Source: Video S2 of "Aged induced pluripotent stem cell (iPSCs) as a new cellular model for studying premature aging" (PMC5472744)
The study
The authors keep human induced pluripotent stem cells (iPSCs), made from skin fibroblasts of a healthy adult man, in culture for more than one year ("aged", a-iPSCs) and compare them with cells of up to 10 passages ("young", y-iPSCs), looking at the nuclear envelope, mitochondria and actin cytoskeleton.

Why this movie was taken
To follow the actin cytoskeleton in living cells after a drug that disrupts actin filaments. Cells were treated with 100 nM cytochalasin D for 1 h at 37°C, washed three times, then given 1 µM SiR-actin, a live probe for filamentous actin (red). Nothing else is labelled. Single panel: an Imaris 3D rendering of confocal z-stacks (63x objective, 0.25 µm z-steps), one stack about every 2.5 min. The printed clock runs from 0 to about 1 h 10 min. Scale bar 20 µm.

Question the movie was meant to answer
What happens to the actin filaments of these cells over time after cytochalasin D treatment, and how fast?

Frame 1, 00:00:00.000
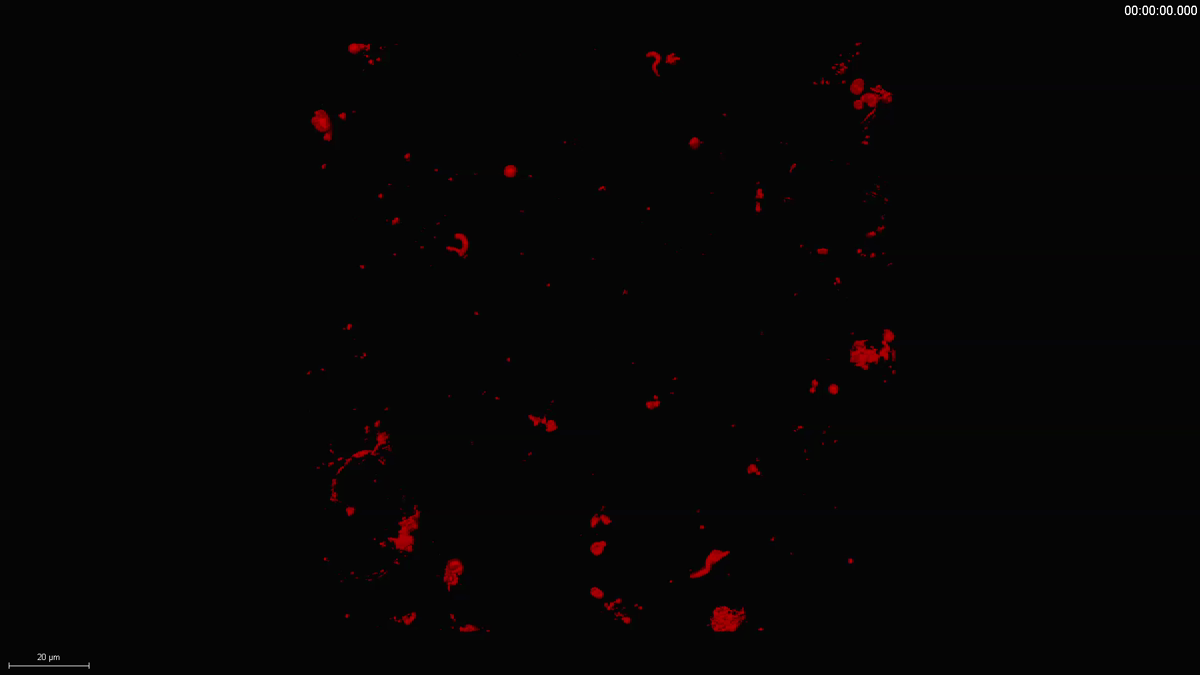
Human iPSCs grow as tightly packed epithelial-like colonies, in which actin normally forms a cortex under each membrane, belts at cell-cell junctions and, especially at colony edges, bundled fibres anchored to the substrate. These networks persist by turnover: monomers add mainly at barbed ends, older filaments are severed and disassembled, and myosin keeps them under tension. Cytochalasin D caps barbed ends, so elongation stalls while disassembly and contraction continue; in other cells, the network tears and gathers into foci. The drug binds reversibly and has been washed out, so the movie tests whether this culture rebuilds its filaments or stays disrupted.

At the start, the detectable F-actin is in pieces. SiR-actin marks isolated dots, compact clumps several micrometres across and a few short curved rods, with no continuous cell outlines or long stress fibres. The clumps are probably collapsed, contracted network, and one broken arc toward the lower left may be a remnant of a cortical or junctional band. The dark areas need not lack cells or actin: monomers are not labelled, and the newly added probe may not yet have filled the cells, so early brightening could reflect dye uptake as well as regrowth. SiR-actin, derived from jasplakinolide, can itself stabilise filaments.

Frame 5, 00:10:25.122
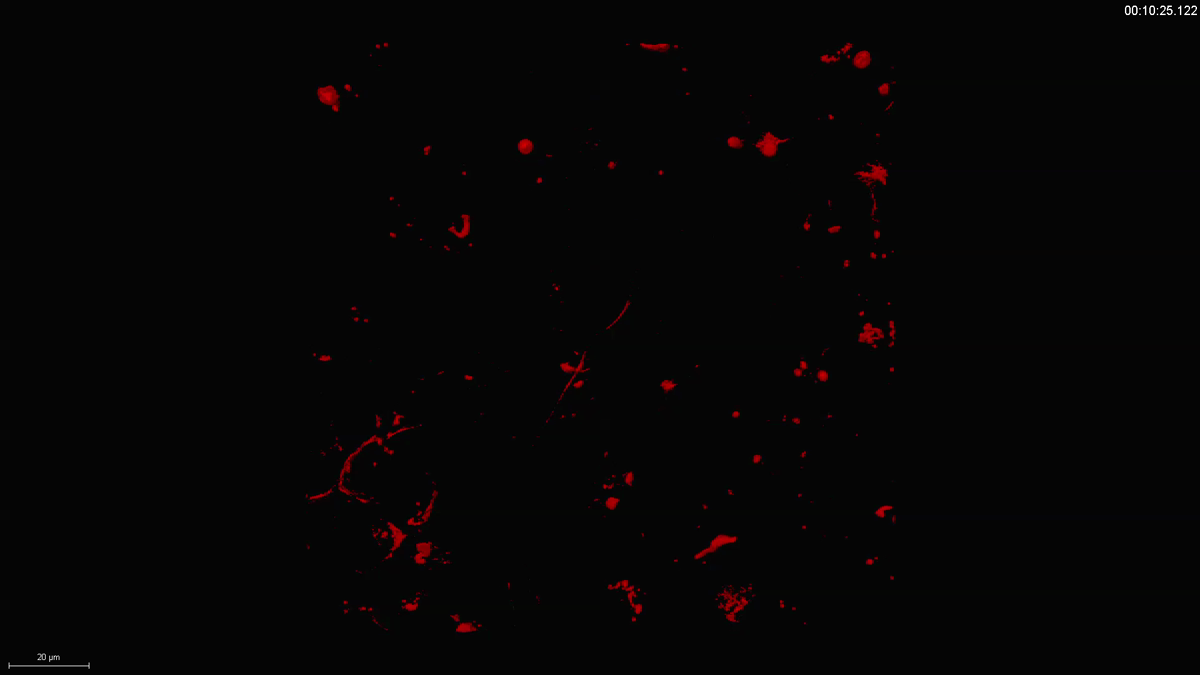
Some cells are starting to rebuild linear actin, patchily and within minutes. In the middle of the field, thin straight bundles emerge by about 3 min, and by 10 min one spans nearly 20 µm beside a small clump. With cytochalasin D leaving barbed ends, elongation can resume, and myosin and crosslinkers probably align the new filaments into bundles. Near the right edge, two foci become spiky, with filaments radiating outward, so some clumps may act as nodes for regrowth.

At lower left, the broken arc becomes more continuous and gains a branch point, supporting the idea of a cortical or junctional band, perhaps where cells meet. Nearby clumps shrink or loosen, while many round foci and the hooked rod persist. Uniform dye loading alone would not explain this mix, though uptake or focus shifts may help reveal fibres. Recovery is not steady: fibres in the lower centre and at the upper right appeared and then largely faded, suggesting unstable early bundles.

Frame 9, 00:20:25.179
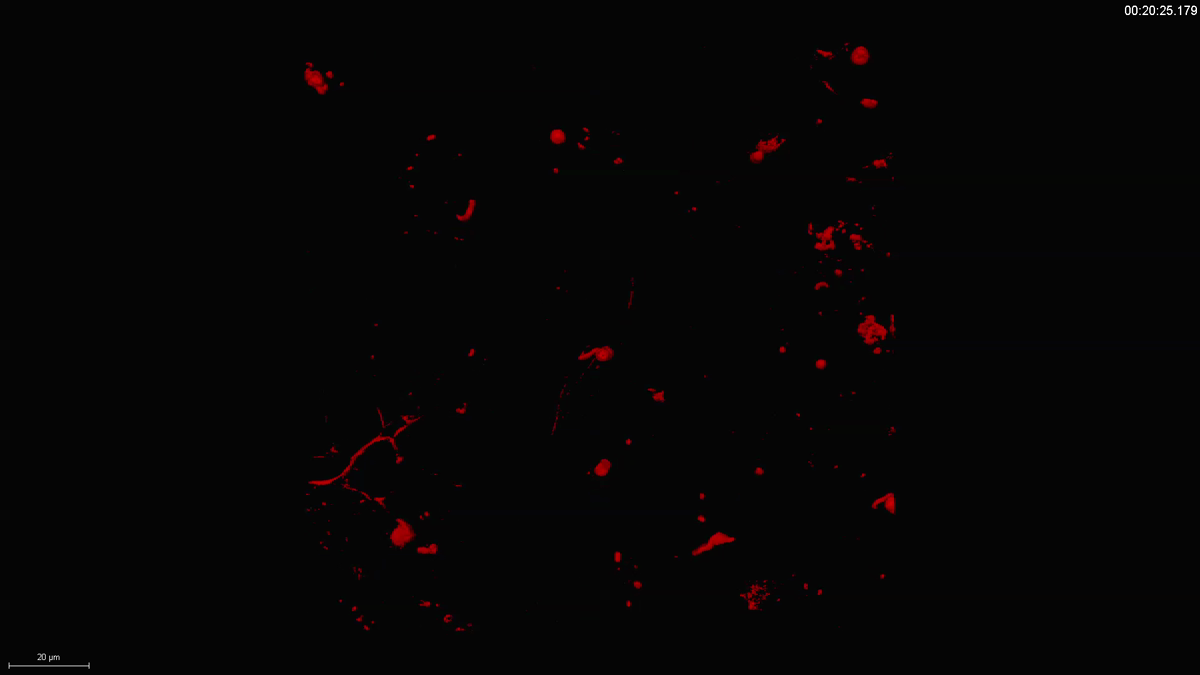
Actin now separates into two fates: one band strengthens while most free fibres fail and compact foci persist. The central bundle stays nearly continuous until about 13 min, then breaks up within roughly 2.5 min, leaving a faint broken line, while the pieces beside it become one larger, tailed clump. Severing or myosin tension probably outpaces elongation there, and the clump may take in some of the filaments, though fibres drifting below the rendering threshold could look similar.

At lower left, the presumed junctional band becomes smoother and straighter and keeps fine side branches, as expected of crosslinked actin under tension and perhaps anchored at adhesions. Just below it, loose clumps condense into one rounded body, so contraction continues alongside repair. The spiky foci on the right lose most of their rays, weakening my idea that they are lasting regrowth nodes; nearby, fragments gather into a new clump from about 15 min. Continued dye uptake alone would not explain these losses.

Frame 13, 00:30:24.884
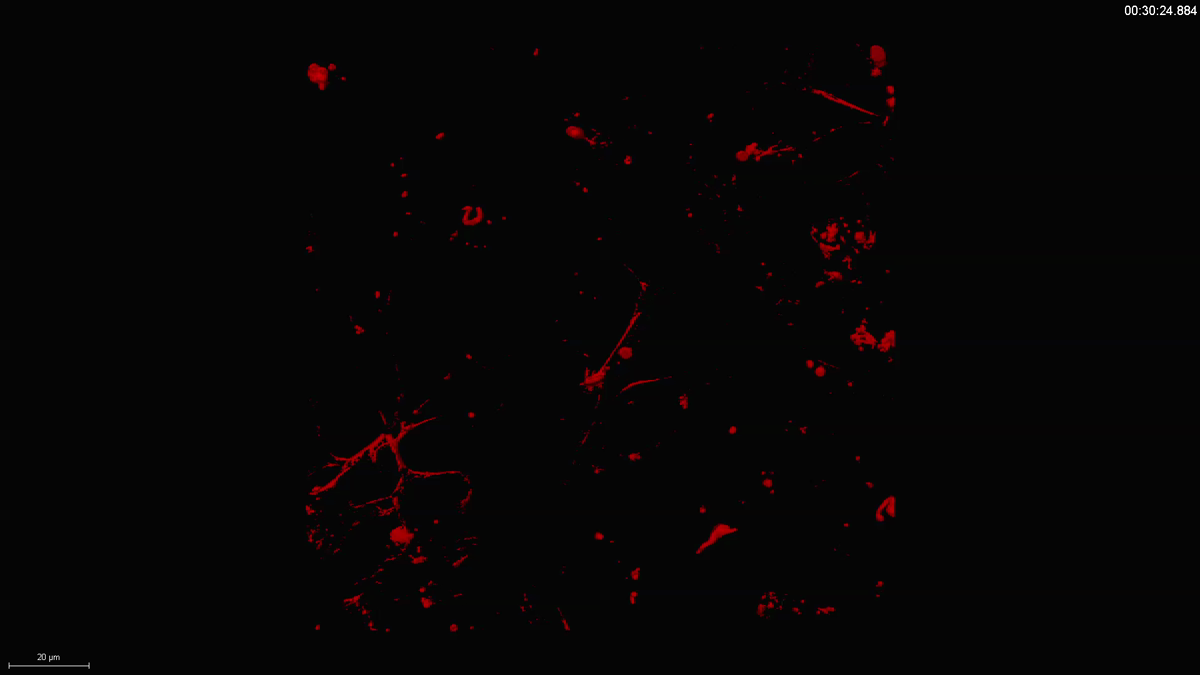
Rebuilding now outpaces breakdown in several places, so my view that most free fibres fail was premature. The broken central bundle returns along nearly the same path by about 23 min and thickens by 25 min, suggesting that its anchors or a sub-threshold strand survived. Its upper part holds and ends in a splayed tuft, perhaps an adhesion or a remodelled focus. The rounded body beside it separates, so not all the clump's actin feeds the fibre. The lower part fades again after 25 min, while a curved side fibre shortens and thickens, as contraction or end loss would produce.

At lower left, the band gains side branches that join into a polygonal mesh reaching the rounded body, possibly reconnecting cortex or junctions. A bundle nearly 20 µm long consolidates at the upper right, and a nearby clump loosens into fibres, partly reviving the node idea. However, an arc on the right comes and goes, many foci remain, and the hooked rod curls almost into a ring, so recovery is local.

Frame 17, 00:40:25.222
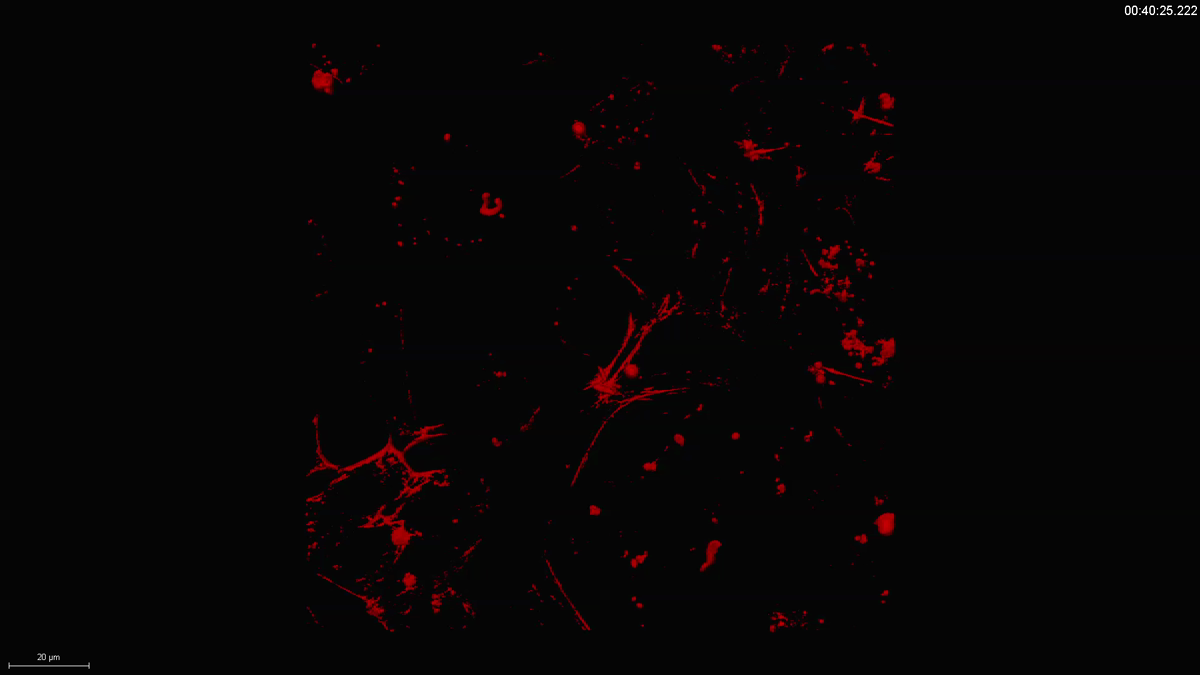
The cells now carry more linear actin than at 30 min, and the central fibres organise around a shared node. By 38 min two bundles diverge from the clump at the base of the central fibre, and by 40 min the side fibre and a curved lower fibre meet close to it. The clump is probably an adhesion-linked or crosslinked hub where myosin tension aligns new filaments. Toward the right, short fibres appear among the foci and one rod reaches about 14 µm.

The gain is not smooth: at 35 min the central and upper-right fibres lose about a third of their detected area and a new bundle at the lower edge vanishes, while the lower-left group gains signal and large round bodies briefly appear. By 38-40 min the fibres return along similar paths. A focal shift that reveals higher structures as it hides basal fibres explains this better than breakage, so some earlier losses that I blamed on severing may also have been focal.

At lower left, the polygonal mesh opens while its main band persists and gains a new branch, suggesting remodelling. Many foci remain, and the tailed body at lower right becomes more compact, so recovery is still incomplete.

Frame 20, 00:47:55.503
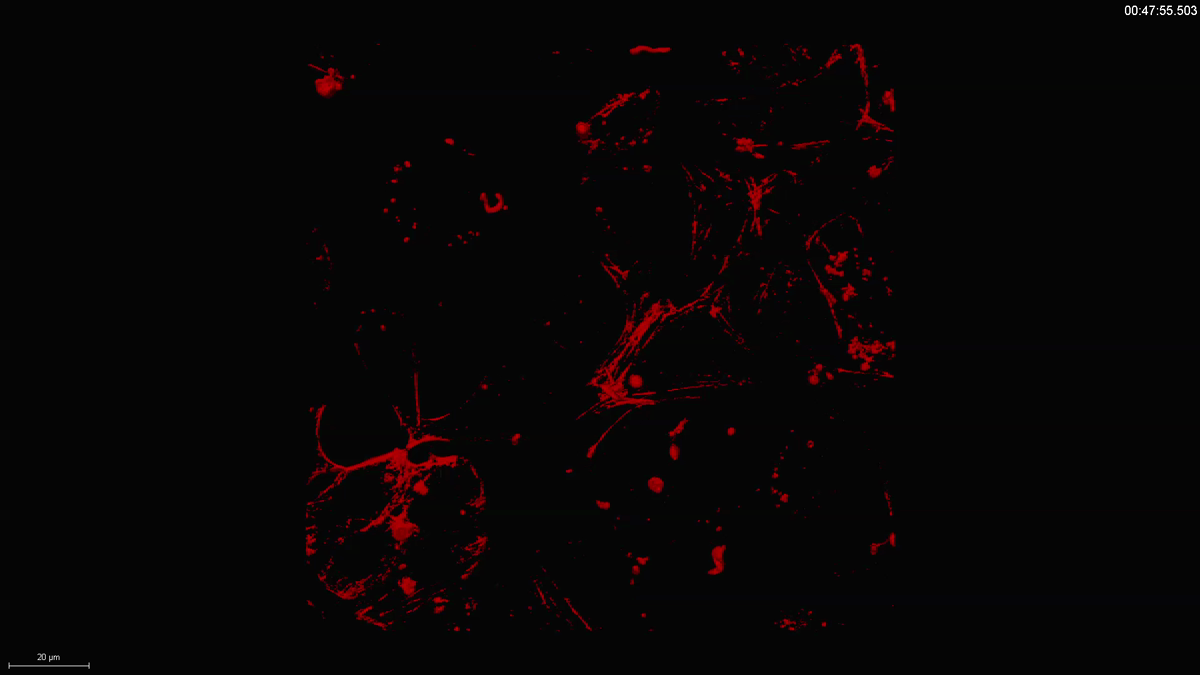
Regrowing actin is now being organised at the scale of whole cells. At lower left, the persistent band becomes the upper edge of a rounded outline about 40 µm across, whose opposite side fills in as a dotted arc from 43 min and is clearer by 48 min. This strengthens the cortex-or-junction reading, although one large cell and a small group remain indistinguishable. Partial outlines also emerge around the foci on the right, probably as cortical filaments regrow along existing membrane.

The central bundles multiply into a broad parallel array, and by 45 min a strand links it to a star-shaped node farther up and right. Tension transmitted between anchored nodes could align such filaments. The curved lower fibre instead separates from the hub and shortens, as expected if it lost an anchor and contracted.

Detected F-actin grows by about 30% between 40 and 48 min. The array gains mostly between 43 and 45 min, but the lower-left group and the upper right are still gaining at 48 min, so a single focal jump cannot explain the whole rise, although dye uptake may contribute. The hooked rod and many foci persist, so the older aggregates dissolve slowly, if at all.

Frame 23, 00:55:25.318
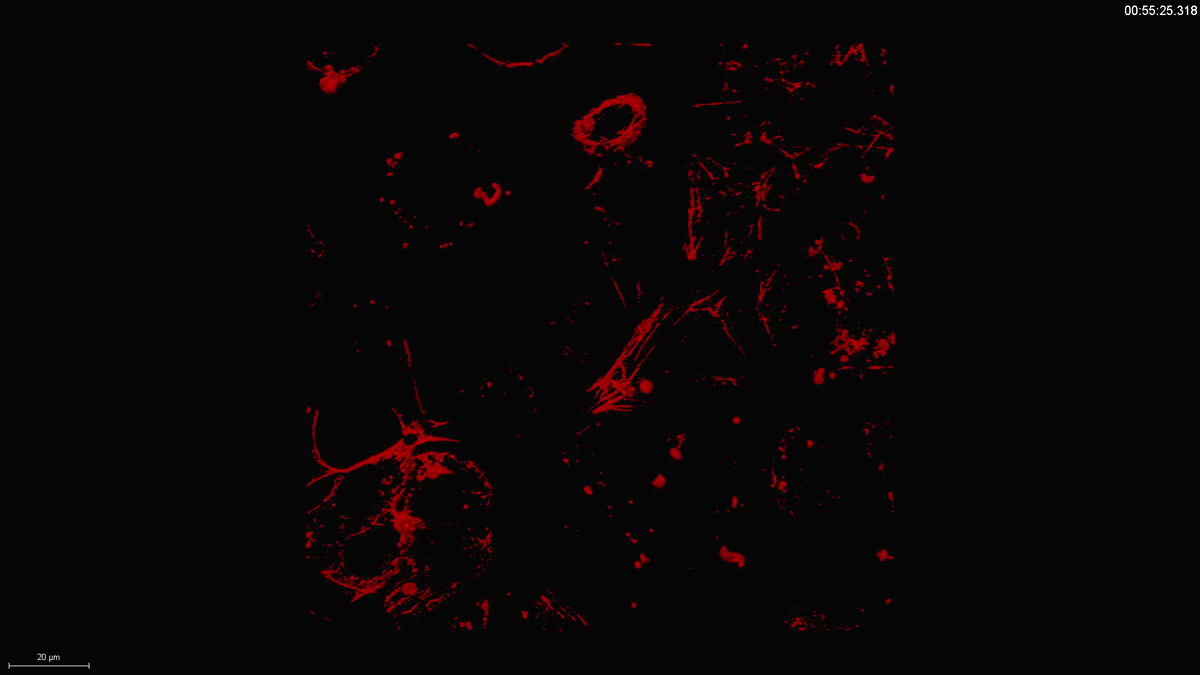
One cell builds a closed actin ring while the shared fibre network partly comes apart. At the upper centre, a broken oval fills in around its pre-existing focus, thickens sharply by 53 min and is continuous by 55 min, about 20 µm long. Between 53 and 55 min its long axis shortens by 2-3 µm and its opening shrinks by about a third while the wall thickens, so filament assembly or bundling and some tightening probably act together. It is probably the cortex or junctional belt of a small or rounding cell, though a perinuclear actin rim is possible. A gain this local argues against uniform dye uptake.

Near the top edge, a dotted arc 25-30 µm long appears between 50 and 53 min and fuses into a nearly continuous band by 55 min, perhaps another cell border.

Meanwhile, the central array stays but loses its strand to the star-shaped node, which then breaks up; a neighbouring fibre thickens and gains a dense end, perhaps an adhesion. The outline on the right breaks up too, so my reading of it as regrowing cortex was too confident. At lower left, the main band holds as the lower rim thickens and the interior breaks into puncta. The hooked rod and many foci remain.

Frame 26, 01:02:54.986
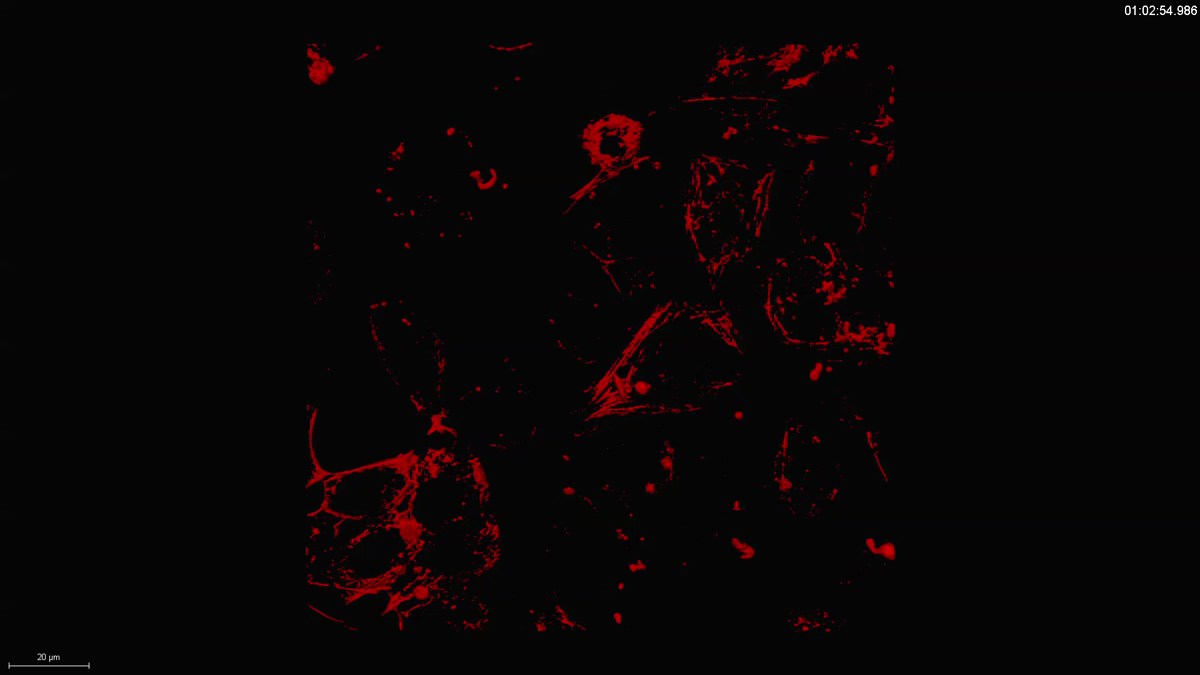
Regrowing actin now outlines several neighbouring cells, probably as filaments reassemble along cortices and junctions that kept their positions. By 60 min, two fibre sets at the upper right converge into a shield-shaped outline, and an arc returns around the foci on the right, so I dropped the cortex reading there too soon. Below them, puncta and short fibres mark an oval of about 16 by 22 µm. The central array holds while fibres extend along its lower side by 63 min. With the upper arc, they nearly enclose a polygon, so the array may be one cell's tensioned edge.

The actin ring rounds up, its long axis falling from about 20 to 16 µm by 60 min, while its opening shrinks to about half and its wall roughens. This is consistent with myosin contraction, though wall thickening or a focal shift could contribute. A straight bundle strengthens beneath it.

At lower left, polygonal compartments sharpen, but the node above detaches from the main band and loses side arms, and a new loop from it fades after 60 min. The top arc slides out of view rather than shortening: the hooked rod and the upper-left clump move 2-4 µm the same way while the centre stays put, so that part of the cell layer is probably being pulled or is shifting locally. The hooked rod and many foci persist, so recovery remains uneven.

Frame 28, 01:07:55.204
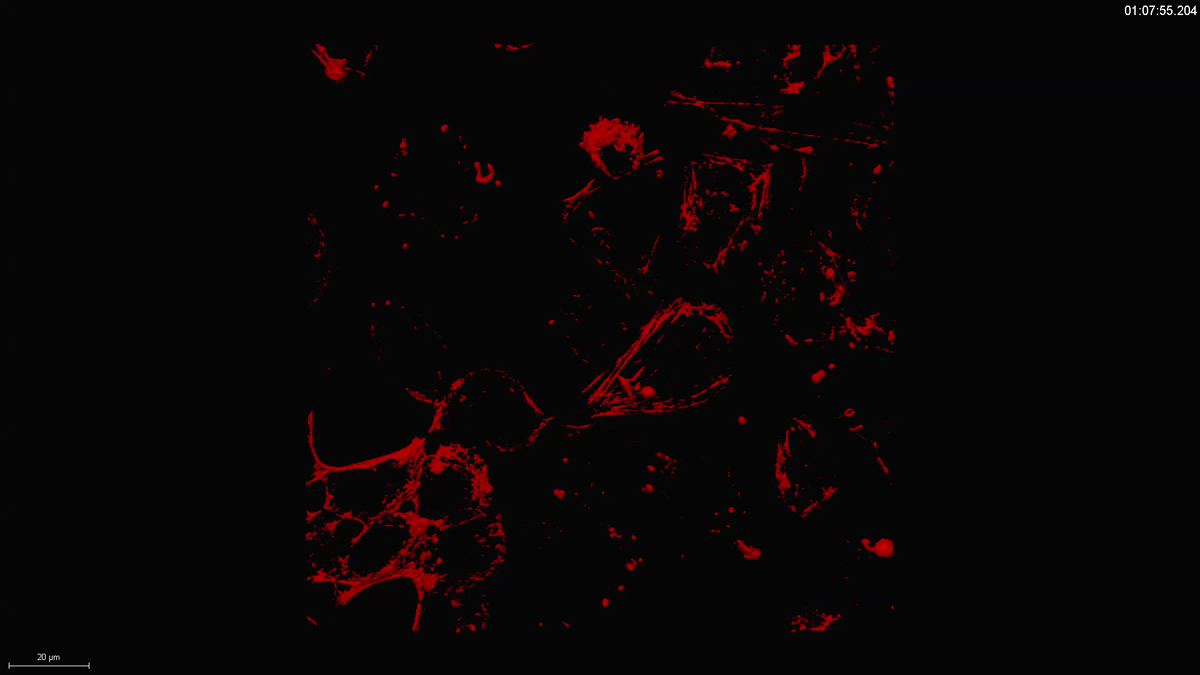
Recovering actin is now joining borders between neighbouring cells. The node above the lower-left group reconnects to the main band by 65 min, and by 68 min a dotted outline about 27 µm long links it almost to the tip of the central array. The outline is probably the cortex or junctions of a cell between them. The central polygon also fills in and rounds, supporting its reading as one cell's border, and the shield-shaped outline gains an upper edge.

In the lower-left group, the compartments now look more like several cells than one. A smooth, inward-curving band replaces the ragged lower rim between 65 and 68 min, a shape expected of a contractile cable held between anchors; human pluripotent colonies are known to carry contractile fibres between large adhesions at their edge (PMC6802214). At the upper right, straight bundles become more continuous, one about 40 µm long.

The actin ring opens on one side by 65 min while actin masses into a thick crescent opposite; by 68 min only a thin strand spans the gap. The tightening was therefore not sustained, although tilt or focus could contribute. The outline on the right breaks up again, and the hooked rod and many foci remain: after 68 min recovery is substantial but incomplete.

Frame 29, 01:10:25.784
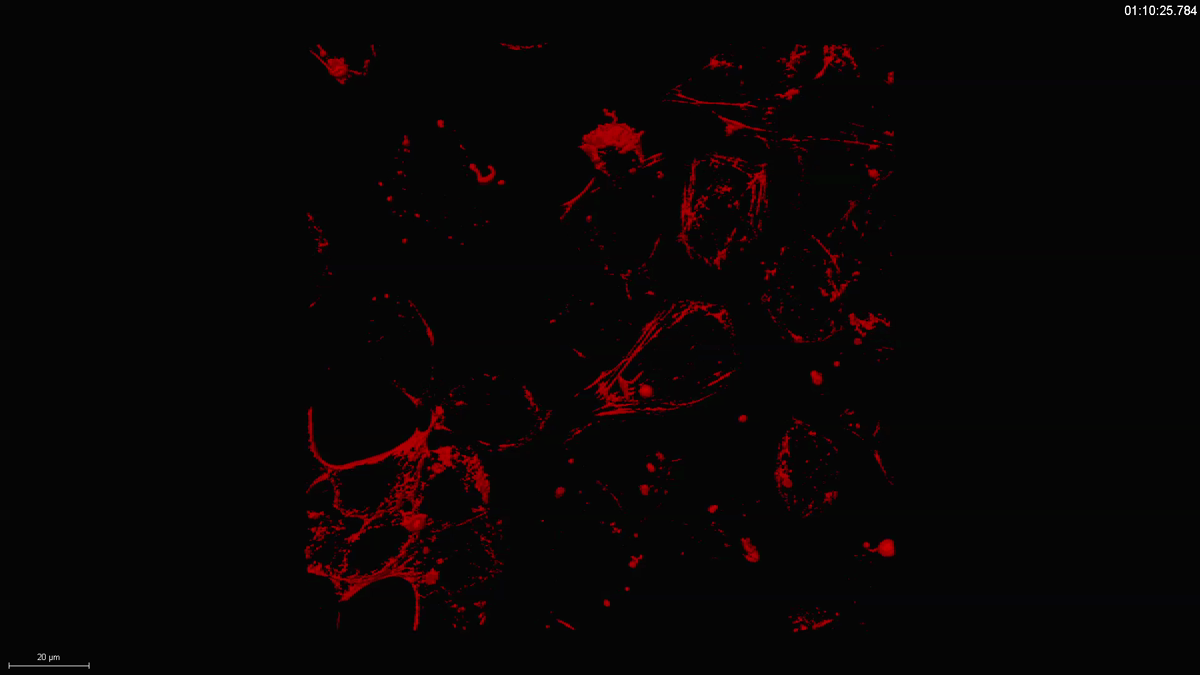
The cells end the movie with borders still being exchanged rather than finished. The shield-shaped cell at the upper right closes its lower edge into a rounded base, and an oval about 20-25 µm across returns around the foci on the right. Meanwhile, the long straight bundle at the upper right loses its continuity. The dotted outline beside the lower-left group loses much of its upper side and its near-contact with the central array, so the joining I described was brief. These borders probably still hold few, weakly crosslinked filaments, although thin structures could also cross the rendering threshold.

At lower left, the main band and the inward-curving cable persist, as expected of anchored, tensioned bundles. The ring's remaining crescent becomes denser, probably through further bundling or contraction.

Overall, linear actin reappears within minutes and cell-scale outlines after about 45 min, but gaps, foci and the hooked rod remain at 70 min. In the study's companion movie, most likely the young cells after the same treatment, many cell outlines are present at the first stack and fill in steadily. Recovery here is patchier and starts from a more broken network, but one field per culture cannot show that ageing is the cause.

